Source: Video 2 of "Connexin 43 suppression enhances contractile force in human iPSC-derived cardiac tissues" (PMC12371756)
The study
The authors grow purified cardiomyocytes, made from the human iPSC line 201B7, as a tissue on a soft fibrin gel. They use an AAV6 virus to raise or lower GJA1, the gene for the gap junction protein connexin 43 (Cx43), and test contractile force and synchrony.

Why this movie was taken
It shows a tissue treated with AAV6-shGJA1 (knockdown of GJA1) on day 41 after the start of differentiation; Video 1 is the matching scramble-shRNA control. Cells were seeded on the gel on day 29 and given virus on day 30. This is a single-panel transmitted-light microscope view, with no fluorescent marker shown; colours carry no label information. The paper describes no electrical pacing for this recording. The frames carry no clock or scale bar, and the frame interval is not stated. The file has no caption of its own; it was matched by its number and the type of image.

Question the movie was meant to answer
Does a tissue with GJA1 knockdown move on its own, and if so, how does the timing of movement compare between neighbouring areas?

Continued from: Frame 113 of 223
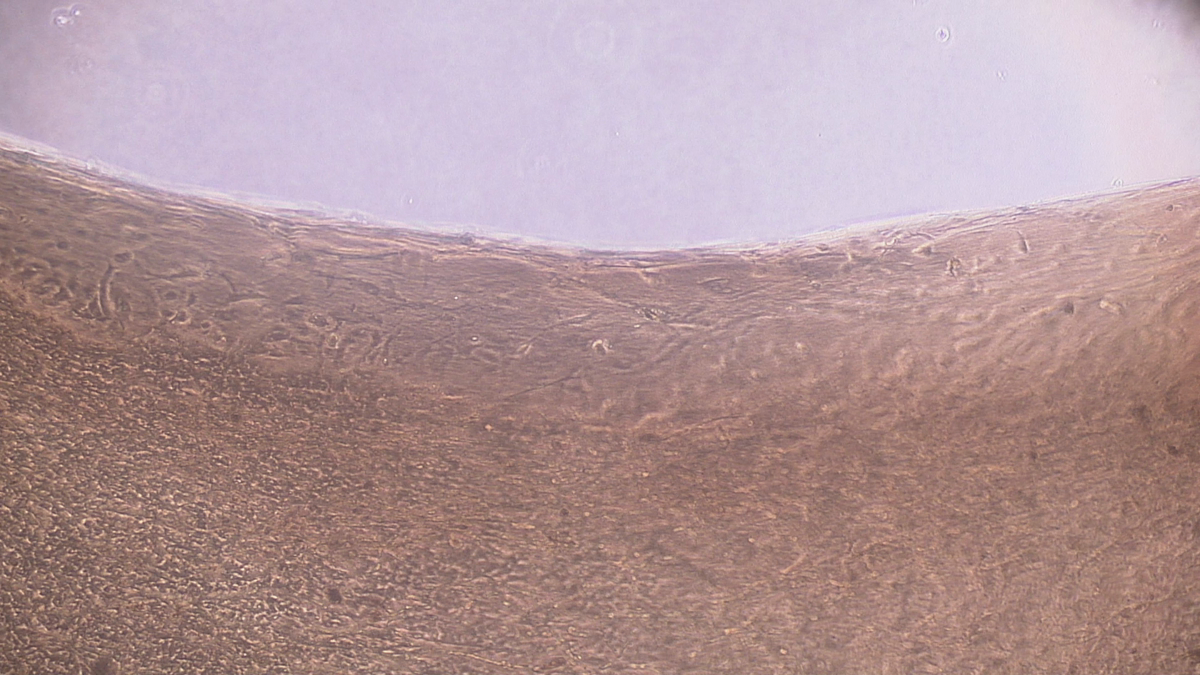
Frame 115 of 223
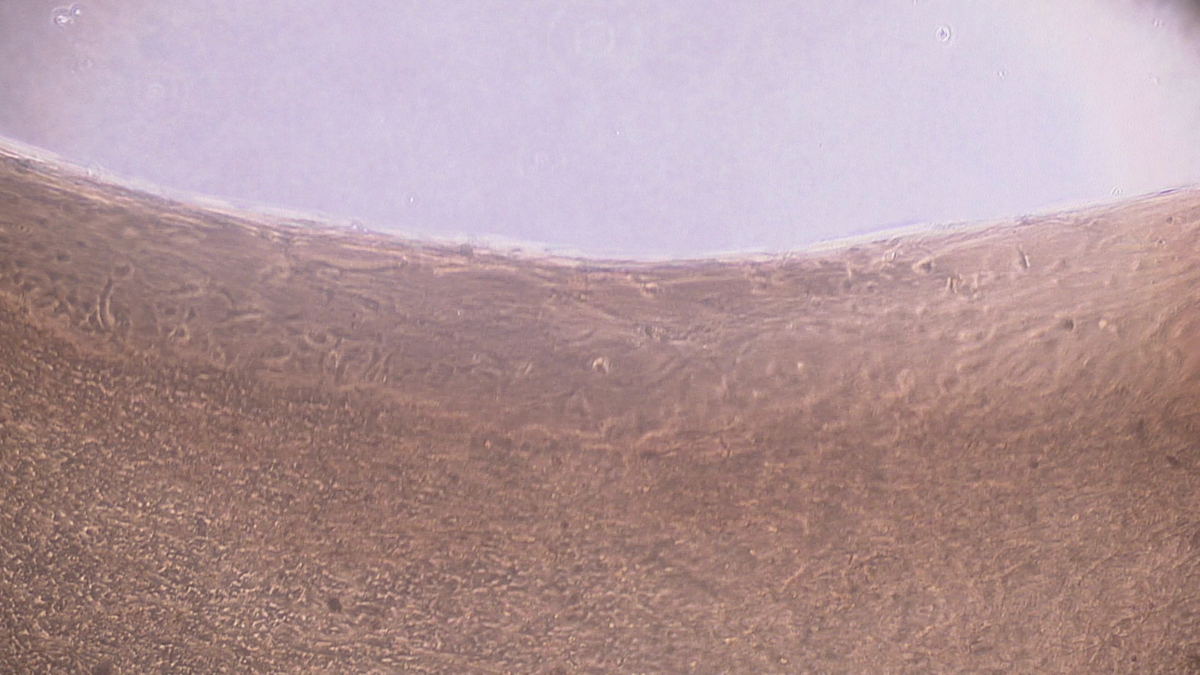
The knocked-down tissue has fired its next spontaneous beat. The sheet is moving away from its free edge everywhere by frame 114 and moves further by frame 115. Pacemaking cells have probably reached threshold and set off calcium release and sarcomere shortening. This onset comes about 58 frames after the last, matching the cycle suggested by the relaxations.

The strain repeats that of the previous beat: in the centre, margin cells move inward most, the dense-layer border slightly less, and the edge and a deeper mark only a little over half as far. The myocyte-rich layer is again shortening across the edge and stretching the outer margin.

The right side starts first again, already in frame 113, and the left follows about 0.7 frame later, which is why the left has moved less far by frame 115. The same right-to-left order in two beats suggests one stable site of first activation on or beyond the right side. The stagger is small, faster conduction detail would be missed, and gel pull could carry weakly coupled areas along.

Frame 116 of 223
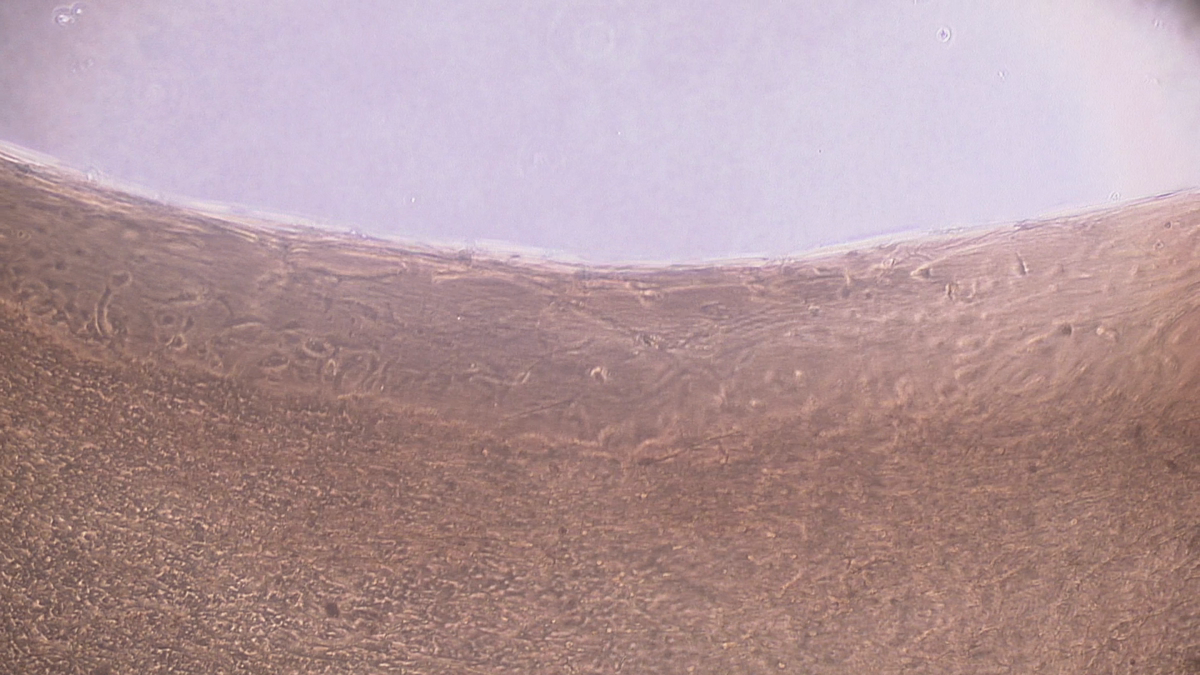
The knocked-down tissue is still shortening in its second beat, but it is slowing. The sheet moves further from its free edge with no return, close to the phase of frame 58 in the first beat. A small bright mark in the margin was streaked along the direction of motion at frame 115 and is now compact, which fits slower movement, probably as cross-bridge force comes into balance with the stretched fibrin. This favours slower motion over gel folding as the reason for the sharper strands I noted at frame 58.

In the centre, margin cells and the dense-layer border again move inward more than the edge or a deeper mark. Marks across the tissue also slide slightly toward the left margin, so the net pull is probably oblique, perhaps shaped by contracting tissue out of view.

The left, central and right areas all continue inward and none opposes. The left, which started later, now covers as much distance as the right and is catching up. The second beat thus repeats the slight right-to-left stagger of the first, whether by conduction through residual coupling or by gel pull.

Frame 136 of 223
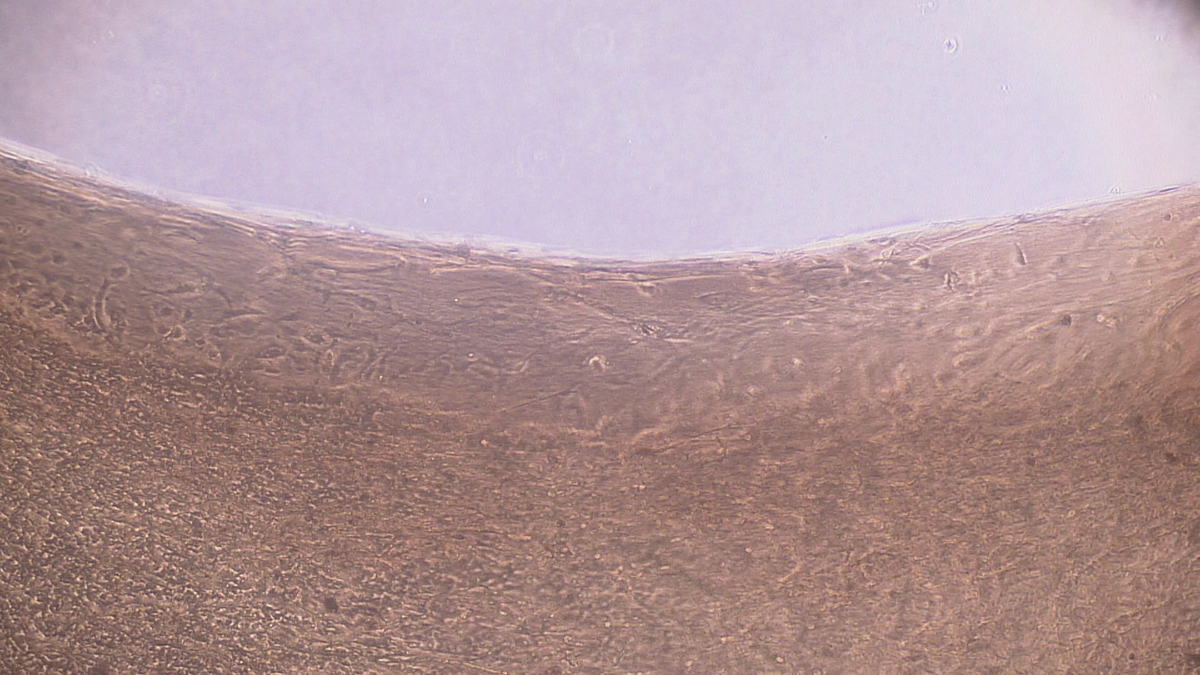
The knocked-down tissue has passed peak shortening in its second beat and is now well into relaxation. The sheet moves about a third further inward after frame 116, holds near its inward limit at about frames 119 to 122, starts back slowly, then returns faster from about frame 127 and is still moving at frame 136. That slow start probably reflects cross-bridges still bearing load as calcium falls, before enough detach for the stretched fibrin to recoil.

The peak and return occupy nearly the same phase after onset as in the first beat, so activation and early relaxation repeat closely. Central margin cells and the dense-layer border return furthest, the edge about two-thirds as far and a deeper mark a little over half as far.

The right side leads the early return by about 0.7 frame, as in the first beat, so the order of letting go follows the order of activation. The dense layer on the left moves least, which uneven gel stiffness or muscle thickness could explain without weaker coupling. No extra twitch is visible.

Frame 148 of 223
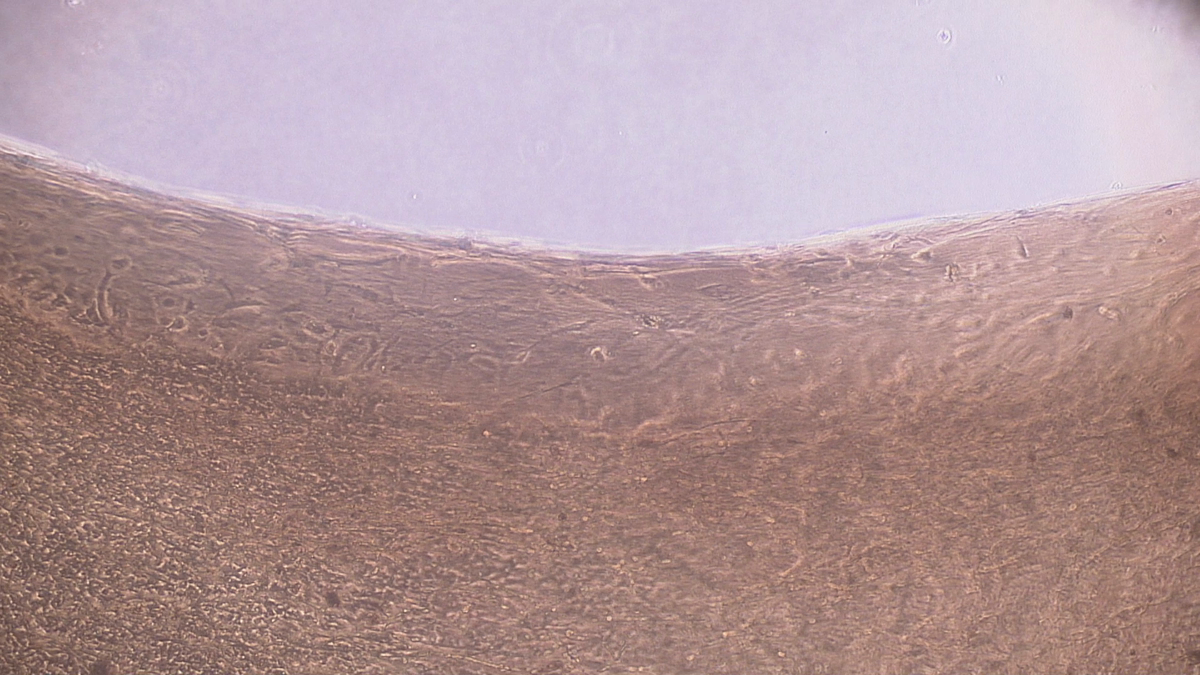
The knocked-down tissue has stalled part-way through relaxation and is now starting its second recoil. The return toward the free edge slows to a near stop around frames 140 to 143, with more than a quarter of the beat's displacement still held, then gathers speed again and is moving clearly by frame 148. This is the third relaxation in a row to come in two steps, at nearly the same phase after onset, so the late hold is a regular feature of this tissue's beat and not slow settling of fibrin.

The dense layer on the right again keeps its remaining shortening through the stall while the left side re-lengthens, and the sheet slides slightly toward the right. Some of that slide undoes the leftward slide of shortening, but a late pull from tissue on or beyond the right side would add to it.

Margin cells return furthest and the edge and a deep mark least, so the outer margin keeps narrowing. No area clearly reverses. The repeating difference between right and left is small, yet it suggests that relaxation is less uniform than activation here.

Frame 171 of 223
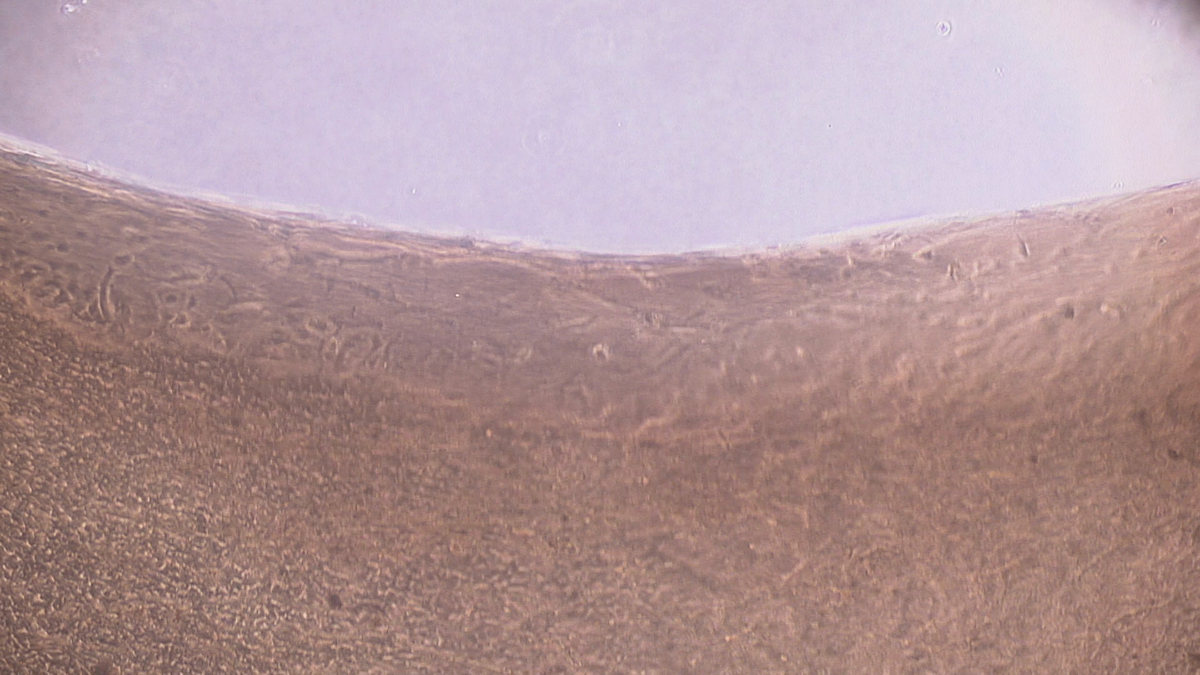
The knocked-down tissue completes its second recoil, rests, and fires a third spontaneous beat. The central margin cells and dense-layer border make most of their remaining recoil by about frame 153, then settle and hold still through frame 170. By frame 171 the whole sheet has moved back inward, clearly more than in a first step of the earlier beats; fine texture is smeared, partly by the fast motion.

This onset falls about 57 frames after the last one, about one frame shorter than the 58 before it. The rhythm is nearly regular.

The order of movement has changed. In the two earlier beats the right side moved first. Here the deep part of the dense layer leads, the margin lags behind it, and left and right differ much less. The strip between them is briefly stretched, as expected when one part shortens before its neighbour. The site of first activation has probably shifted to tissue deeper than the field, or a second pacemaking area got there first. No area twitched during the rest, so strong independent firing between beats is still not seen.

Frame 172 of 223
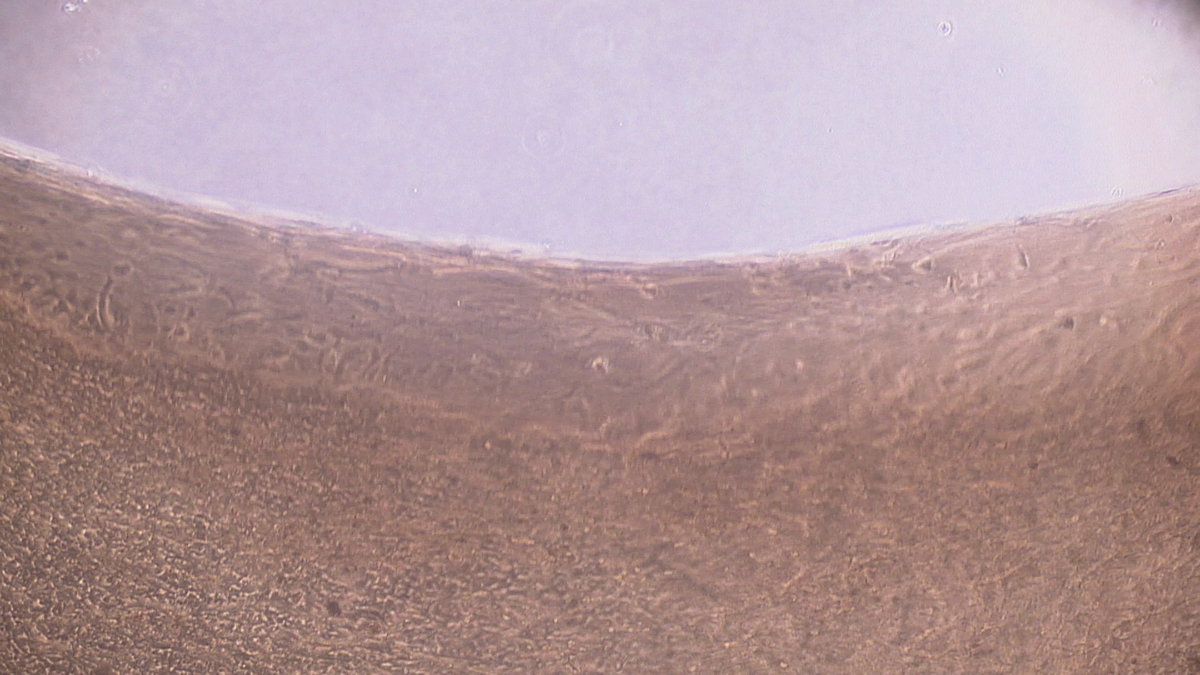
The knocked-down tissue is in the fast shortening phase of its third beat, probably as calcium release recruits cross-bridges across the myocyte-rich layer. In this single frame, central margin cells move furthest from the free edge, the dense-layer border slightly less, and the edge and deep marks clearly less. The margin, which lagged at frame 171, is thus catching up with the deep layer, and the earlier strain pattern is being restored.

A small bright mark in the margin, still compact at frame 171, is now streaked along the direction of motion, which fits this late start of the margin.

The left, central and right margins have all moved inward by frame 172. The stagger across the field remains under a frame, but its direction differs from before: the deep layer runs about half a frame ahead of the margin, and right leads left by only about 0.3 frame. That argues for a changed site or route of first activation, although the gel could also pass the deeper tissue's pull to the margin with a slight delay.

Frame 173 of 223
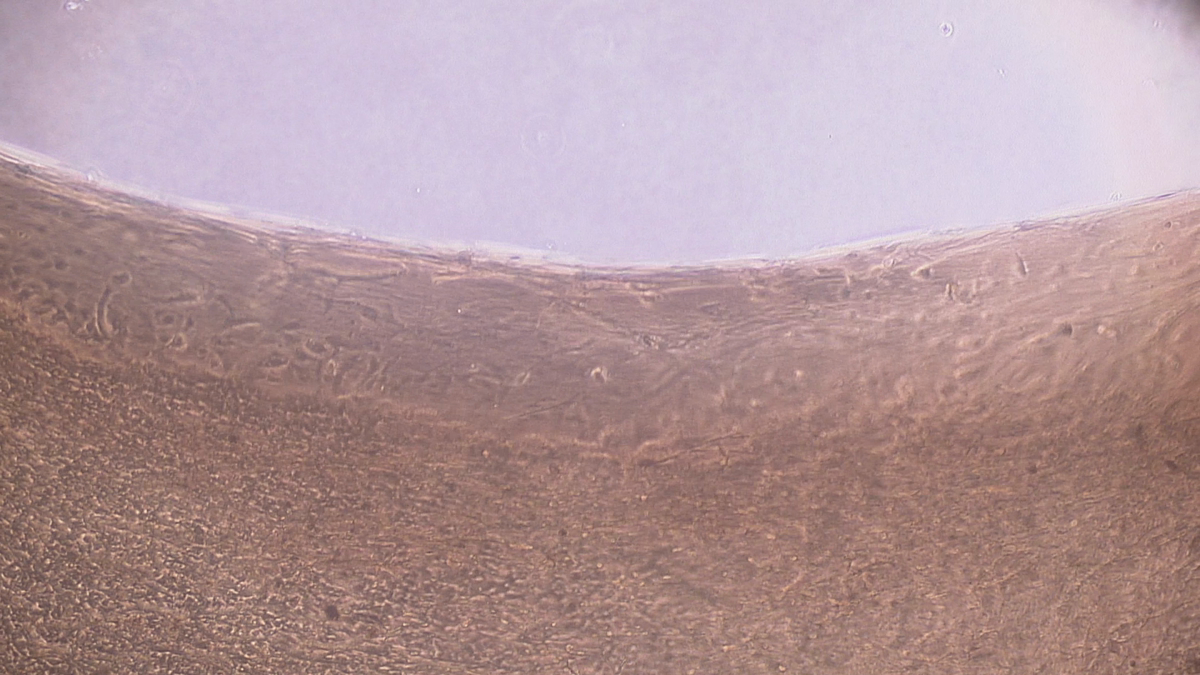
The knocked-down tissue is still shortening in its third beat, but it is slowing as cross-bridge force comes into balance with the stretched fibrin. The sheet moves further from its free edge, yet the margin mark that was streaked at frame 172 is compact again, much as the same mark became compact at frame 116 in the second beat. The third beat therefore runs close to 57 frames behind the second.

Central margin cells and the dense-layer border again move inward about twice as far as deep marks, with the edge in between. Marks also slide slightly toward the left margin, as in the second beat, so the final direction of pull is much the same even though the beat began differently.

The left, central and right margins all continue inward and none opposes. The margin is still behind the deep layer by about half a frame or slightly more. A changed order of activation with an unchanged final shape suggests that the same muscle is recruited by a different route, as could happen when coupling is weak enough for more than one pacemaking area to compete; gel pull could mask larger differences.

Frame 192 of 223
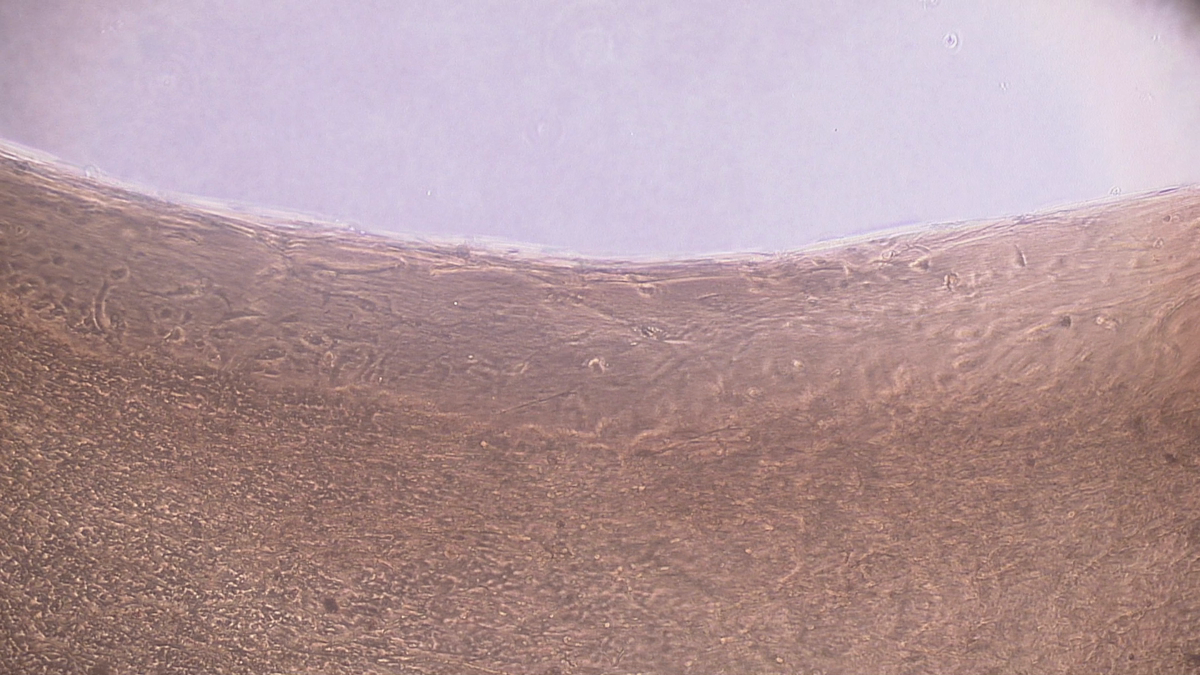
The knocked-down tissue has passed peak shortening in its third beat and is now in the faster part of relaxation. After frame 173 it moves a little further inward, holds at its limit from about frame 176 to 179, starts back slowly by frame 183, then returns faster from about frame 186 and is still moving at frame 192. Each step falls almost as long after onset as in the second beat. Calcium removal, cross-bridge detachment and fibrin recoil therefore probably follow nearly the same course so far, although the beat began in a different order.

Central margin cells and the dense-layer border again recover furthest, a deeper mark a little over half as far and the edge in between, so the myocyte-rich layer re-lengthens while the outer margin narrows.

The left, central and right areas all return outward, with no extra twitch visible. The deep layer, which shortened first in this beat, also lets go slightly ahead of the margin, so regional order of relaxation again follows order of activation. The dense layer on the left moves least, as in every beat, probably a fixed local property.

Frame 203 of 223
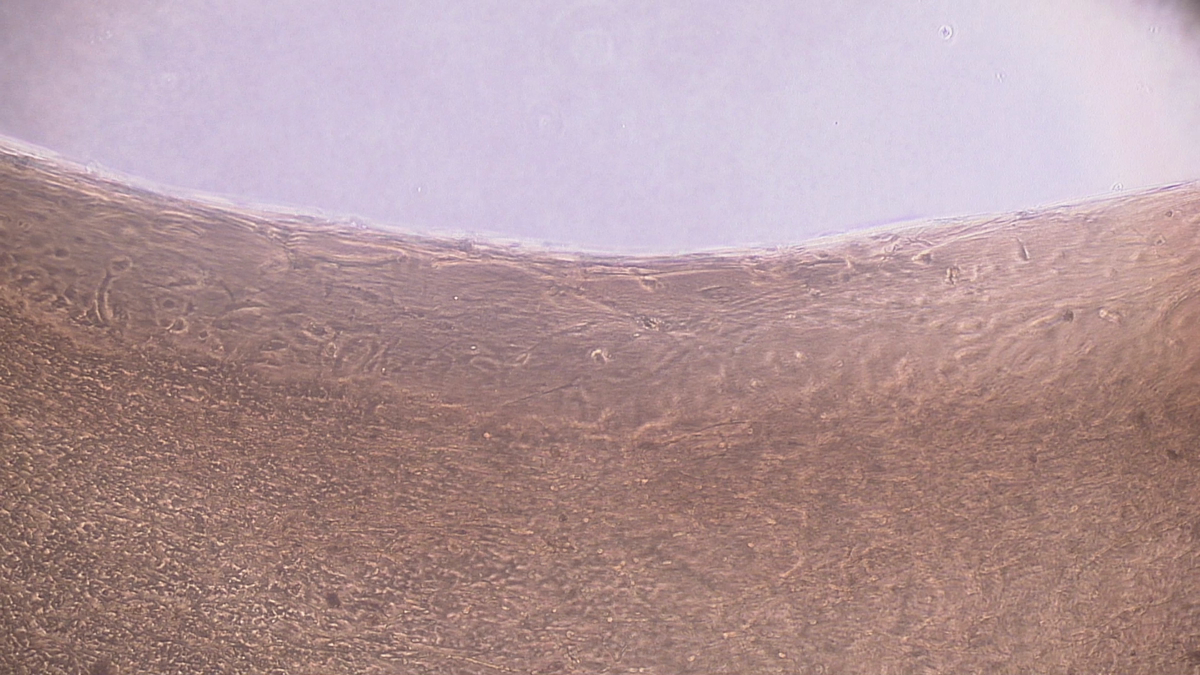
One part of the knocked-down tissue contracts out of step with the rest. As the sheet reaches the stall in its third relaxation, a patch at the right side of the field, around the border of the dense layer, shortens again at about frames 200 to 203. The right margin turns slightly inward while the left and central margins keep returning outward, and marks across the sheet are drawn toward the patch, those nearest it furthest. They pass their resting sideways position, so this is an active pull and not plain recoil. The right-hand dense layer loses about 1% of its area again, against about 9% in a full beat.

This local twitch comes about 30 frames after the beat began, when the rest of the field is relaxing. The stalls in earlier beats came at a similar phase with the same side holding its shortening, so they may have been weaker or more distant versions of it. A late afterdepolarisation, a second pacemaking focus, or a wave re-entering a patch that recovered early are all possible; reduced Cx43 would make each easier to confine, but the movie cannot choose. It is direct evidence of mistimed movement between neighbouring areas.

